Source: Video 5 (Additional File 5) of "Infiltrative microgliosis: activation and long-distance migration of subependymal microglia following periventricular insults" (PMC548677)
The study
The authors study subventricular microglia, the microglia lying next to the fluid-filled brain ventricles, in adult C57BL/6 mice. They inject substances into the lateral ventricle and examine these cells in fixed tissue and in live brain slices.

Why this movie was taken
It belongs to the experiments with HIV-1 tat protein (2.0 nM, injected into the ventricle); deactivated tat was the control. Live slices (200–400 µm) were cut 24 h after injection and filmed by confocal microscopy. Microglia were vitally labelled with fluorescent IB4 lectin (Alexa 488 or 568; the red signal here is probably Alexa 568), which can also label blood vessel endothelium. Single panel. The thick red line in the opening frame marks the ventricle; small marks there appear to flag three cells the authors highlighted. Each frame is a 2D projection of 6 planes 8 µm apart, taken every 90 s, 40× original magnification; 21 frames in the file. No clock or scale bar is visible; the matching figure field is about 200 µm wide.

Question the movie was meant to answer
What do labelled microglia near the ventricle and in the neighbouring tissue do over time after tat injection?

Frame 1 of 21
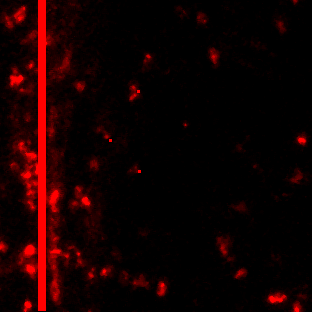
Microglia, the brain's resident immune cells, are being watched where brain tissue meets cerebrospinal fluid. A ciliated ependymal layer lines the ventricle, and the subventricular microglia just beneath it are well placed to sense molecules entering from the fluid. In healthy brain, microglia generally keep their cell bodies in place and survey with fine, mobile processes. HIV-1 tat, which infected cells can release, is known from other work to activate microglia and attract monocyte-lineage cells. The movie asks whether, a day after tat exposure, these cells stay put, reshape or migrate.

IB4, which binds galactose-bearing surface sugars, reveals labelled cells crowded along both sides of the marked ventricle and scattered more sparsely through the deeper tissue. Most appear as compact or lobed bodies roughly 10 µm across, with few obvious long processes. That would fit partly retracted, activated microglia, but thin branches could be lost in this coarse projection, and slicing itself activates these cells. The continuous labelled strip beside the ventricle probably combines microglia with overlapping or diffuse label, and some elongated profiles could be endothelium. The three flagged cells lie some 40–60 µm from the ventricle. A single frame cannot show whether any cell is moving, or whether tat caused this arrangement.

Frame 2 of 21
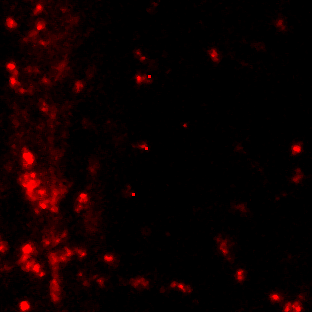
Some microglia appear to be moving their whole cell bodies, while others nearby stay anchored. If the flags follow the same cells in order, two have moved farther from the ventricle and the third has moved mainly alongside it, by roughly 10–25 µm. Several cells in the deeper tissue barely shift, so slice drift cannot explain this. The upper flagged cell also changes from a stacked, two-lobed form to one bright body with a dimmer lobe beside it, as expected if actin and myosin are remodelling the cell while it crawls.

Over 90 s, these steps would mean about 8–16 µm/min, unusually fast for microglia. Either more time separates these frames or some identities are mismatched, so the speeds are provisional. Beside the ventricle, label is also rearranged, but some newly visible cells were simply hidden by the line. The mix of mobile and stationary cells suggests varied activation states; one step cannot show directed migration or a tat effect.

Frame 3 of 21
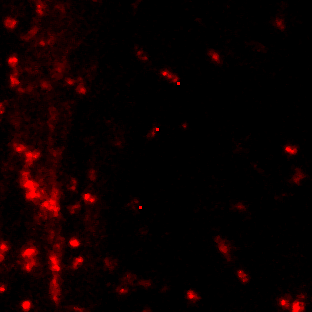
The three flagged microglia are still travelling through the tissue, and each is farther from the ventricle than 90 s before, although the lower one has only regained its starting distance. The upper one moves nearly 20 µm almost directly away and lengthens from a compact, lobed body into an oblique, elongated one, as expected if a migrating cell extends its front before its rear catches up. The other two shift about 10–14 µm, with a large component parallel to the ventricle, so their paths are less direct. An unflagged cell beyond a row of labelled bodies also runs outward, by about 9 µm, and shortens from an elongated to a rounder form, so outward travel is not limited to the cells the authors chose. Because the neighbour just beside the upper cell and several deeper cells barely move, local differences in adhesion or activation probably matter more than a shared tissue force.

Alongside the ventricle, the crowded label resolves into different clusters and separate round bodies. This suggests cells crawling past one another or changing depth, but their identities cannot be matched securely. The upper cell's implied speed, about 12 µm/min at 90 s per frame, remains surprisingly high for microglia; a longer interval, mismatched cells or labelled infiltrating leukocytes could explain it.

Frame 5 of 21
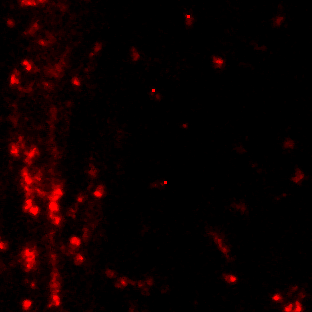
Cells near the ventricle keep migrating, but their paths now differ more, which argues against a simple march straight away from it. The lower flagged cell starts a clear outward run of about 23 µm over two frames, and in doing so reverses its earlier course along the ventricle. The middle one first moves outward, then turns back slightly while travelling mainly parallel to the wall. Such turning fits cells repeatedly rebuilding their actin-rich front, perhaps following local cues or tissue paths. A cell beside the ventricle also seems to separate from its neighbour and advance obliquely into the tissue.

The upper flagged cell rounds up, then its flag jumps some 40 µm along the ventricle's axis. That is implausible for one crawling microglial cell in 90 s, so a longer gap or a switched identity is likely. Several deeper cells stay in place, though one shifts about 8 µm toward the ventricle, showing that motility is neither universal nor uniformly outward.

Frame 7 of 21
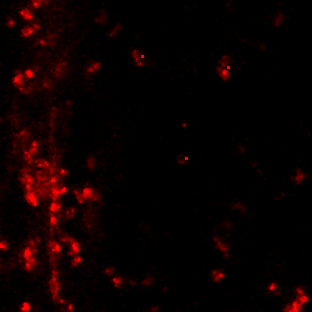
Migrating microglia are now approaching other labelled cells, with no shared outward direction. The upper flagged cell reverses its previous course along the ventricle's axis, travelling roughly 25 and then 15 µm until its label merges with that of a slow neighbour. The middle one turns partly back toward the ventricle and draws alongside another cell. Chemokine or purine signals between cells could promote such meetings, but this projection spans tens of micrometres in depth, so overlap does not prove contact.

Nearer the ventricle, two cells advance obliquely into the tissue by about 15 µm, while a bright cell further along the wall shifts back and its neighbour closes up beside it. The lower flagged cell slows from roughly 15 to 6 µm per frame, as expected if adhesion or protrusion fluctuates. Several deeper cells remain fixed. Because the upper cell again makes a large step, its earlier jump need not be an identity switch, though the speed still suggests longer frame intervals or mismatched tracking.

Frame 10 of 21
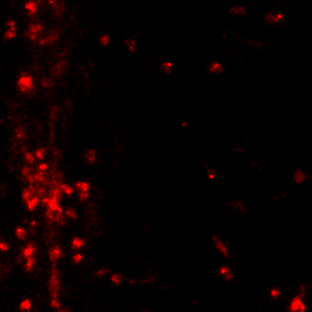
The meetings seen last time were brief: two flagged microglia separate from their neighbours and keep travelling, so any contact did not hold them. The one that had merged with a slow cell leaves it almost in place and runs about 45 µm, in steps of roughly 13–18 µm, outward and along the ventricle. That persistence suggests a stable polarity, with one front sustained over several frames. It ends on top of another, previously still cell, so its identity is again uncertain.

The flagged cell nearer the ventricle first moves parallel to the wall, then turns outward. The third zigzags rather than stalls: its body shifts lengthwise, swings back the other way and swings again, while netting about 20 µm, mostly outward, as if its front were being redirected from frame to frame. Near the wall, two bright bodies have become one compact mass, probably by clustering or stacking in depth, and label in the crowded strip redistributes. Several deeper cells remain anchored.

The repeated large steps make a single tracking error an unlikely explanation for the speed, though infiltrating leukocytes or a longer frame interval remain possible.

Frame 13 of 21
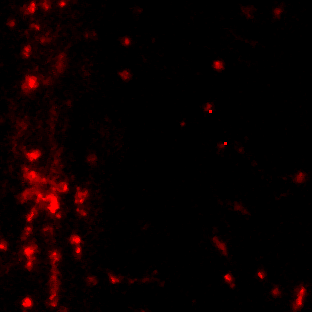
Two flagged microglia now travel toward each other along the ventricle's axis, closing from roughly 75 to 23 µm apart, so the ventricle does not set one common direction. The cell from nearer the wall covers about 40 µm, mostly outward and lengthwise, in uneven steps of about 20, 8 and 14 µm. The other stretches, shortens, turns back toward the ventricle and nearly stalls, as expected when protrusion and rear contraction alternate. Shared chemoattractants could bring them together, but so could chance.

The third flag disappears after one more outward step, while the slow cell it overlapped remains. The runner probably left the imaged depth or could no longer be tracked.

Unflagged cells behave similarly. One rounds an anchored neighbour, first slightly ventricle-ward and then outward. In the deep tissue a faint, elongated body appears, draws up beside a stationary cell and then moves on about 11 µm, mainly parallel to the ventricle, leaving the stationary cell in place. It is probably a passing cell rather than one that budded off its neighbour. Bodies along the wall keep regrouping without a clear net exodus.

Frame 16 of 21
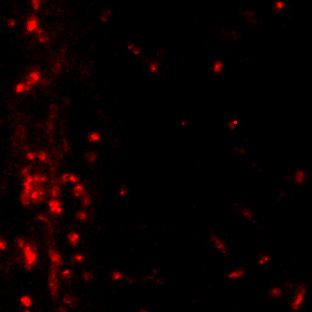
The crowded wall population now loosens, and some microglia appear to leave it for the neighbouring tissue. Separate bodies form an arc along its outer edge, and two cells now lie beyond it; steps of roughly 17 and 24 µm would connect them to bodies at the border, although arrival from another depth is possible. One compact mass gradually stretches and resolves into two bodies about 11 µm apart, most simply two cells moving apart rather than fused or dividing.

The expected flagged encounter does not occur. One cell dims until only its flag remains, then is lost, probably to depth. If the remaining flag follows the other, it moves outward and along the ventricle, then turns back about 10 µm, suggesting its front was rebuilt elsewhere.

An unflagged cell runs 12 and then 9 µm, mostly outward, before nearly stopping, while several deep cells hold position. Stop-and-go crawling therefore extends beyond the flagged cells, though local outward movement still does not establish a shared tat-driven direction.

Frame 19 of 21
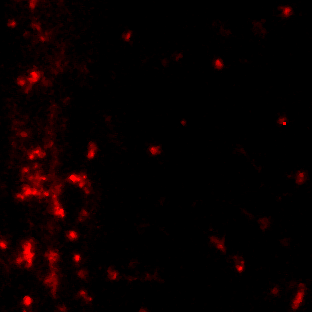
Outward exit now has clearer support: a microglial cell just beyond the crowded wall zone runs about 40 µm deeper into the tissue, slowing from roughly 23 to 10 to 8 µm per frame and finally veering along the ventricle. Its dimmer neighbour stays behind, brightening and lengthening.

The remaining flagged cell also ends about 30 µm farther out, but by a curved path, first partly along the ventricle, then outward, then partly back along it. Such a curve fits gradual reorientation of the leading edge better than a straight pull from the ventricle.

In the deep tissue, a thin cell stretches along a line, brightens at its outer end, then rounds up there, about 13 µm on. This is probably front extension followed by rear contraction, perhaps guided by a vessel or fibre.

The wall does not empty: arc bodies regroup into a tighter cluster. Another cell moves outward but fades, probably into depth, while several deep cells stay anchored.

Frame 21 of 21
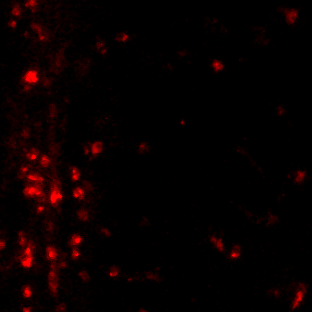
Outward migration does not persist: most of the microglia still in view near the wall turn back, reshape or regroup. If its identity holds, the cell that ran deeper into the tissue dims and drifts about 7 µm back toward the ventricle, while its neighbour rounds up with only a small outward shift. This fits polarity being repeatedly lost and rebuilt.

At the wall, the tight arc cluster separates within one frame into bodies about 12 µm apart, so its cells had not fused. A nearby pair instead closes from roughly 15 to 9 µm. The last flagged cell disappears, then a faint body shows about 7 µm away, possibly the same cell after a change in depth. Other bodies appear or vanish abruptly; this is too sudden for the slow fading of the label and is another sign of traffic in depth.

A deep cell shifts about 8 µm while others hold position. Overall, the movie supports motile, clustering cells, some moving outward. The paper's separate deactivated-tat film shows mostly fixed, vessel-like label and few compact bodies, which fits a tat-linked response, but insecure cell identities and one slice per condition leave the cause unproven.

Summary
Microglia usually survey the brain with fine processes, while activation can make them retract these and crawl. Here IB4 shows mostly compact cells, crowded along the ventricle and sparse deeper in the tissue. Over a nominal 30 minutes (90 s per frame), some move their whole bodies while others stay nearly fixed, so drift cannot explain the travel. By 3 minutes two of the three flagged cells lie farther from the ventricle; the third has moved only alongside it, and an unflagged cell also runs outward. By 13.5 minutes the flagged cells have turned, approached neighbours and moved on. Two of the flags are lost, one just after 15 minutes and one just after 19.5 minutes, probably as cells change depth, and by 22.5 minutes separate bodies lie beyond the crowded wall zone. By 27 minutes one such cell has run about 40 µm deeper; by 30 minutes it has drifted slightly back. Wall clusters repeatedly tighten and loosen, but the wall population does not empty. The label fades slowly, by about a third overall, which can dim cells but not make them vanish between frames. Alternating elongation and rounding fits cycles of front protrusion and rear contraction, though the actin and myosin behind them are not labelled.

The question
The movie partly answers it. After tat injection, some labelled cells near the ventricle migrate into neighbouring tissue (frames 1–4, 7–10 and 16–19), but with pauses, turns and reversals (frames 5, 13 and 21). The longest flagged track, if it is one cell, ends about 110 µm farther out after some 250 µm of winding path. Wall cells mostly regroup, and several deeper cells stay anchored throughout. The flagged cells show a net outward tendency, but they were chosen by the authors, and unflagged cells also move along or toward the ventricle. The paper's deactivated-tat film, a wider view at the third ventricle, shows mostly fixed, vessel-like label and few compact bodies, whereas its tat counterpart is crowded with moving ones. That supports a tat-linked response over slicing alone. It is not proof: the control label fades by more than four-fifths, poorly labelled microglia would be missed, each condition is one slice, and no film shows the tissue before injection.

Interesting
First, mobile and anchored cells coexist within tens of micrometres (frames 1–21). They may differ in activation, adhesion or identity; endothelium could account for some fixed label, as it does in the control film. I am confident of the difference, not its cause. Tracking in 3D, then staining the same cells for P2RY12, CD68, integrins and CD31, would test this.

Second, the flagged tracks average roughly 7–12 µm/min. Microglia in newborn rabbit brain slices moved at about 0.1–1.5 µm/min (PMC4802843), while uninfected CD45-labelled blood-derived cells in Toxoplasma-infected mouse brain averaged 7.7 µm/min (PMC9765297). Infiltrating cells, tracking errors, a longer frame interval or a wrong scale could explain this. Cells measure smaller here than in the tat film with a stated field size, so true distances may be larger, not smaller. I am moderately sure the steps are real but unsure of the speed. Fate-mapped microglia, labelled blood leukocytes and recorded timestamps would decide.

Third, a beaded line persists beside a nearly stationary cell at its ventricle-side end (frames 10, 16 and 21). Similar thin, fixed lines in the control film make a capillary with a perivascular microglial cell the likelier reading, though a cell process is possible. My confidence is low to moderate. A vessel dye with a microglial reporter would distinguish them and show whether migrating cells follow vessels.

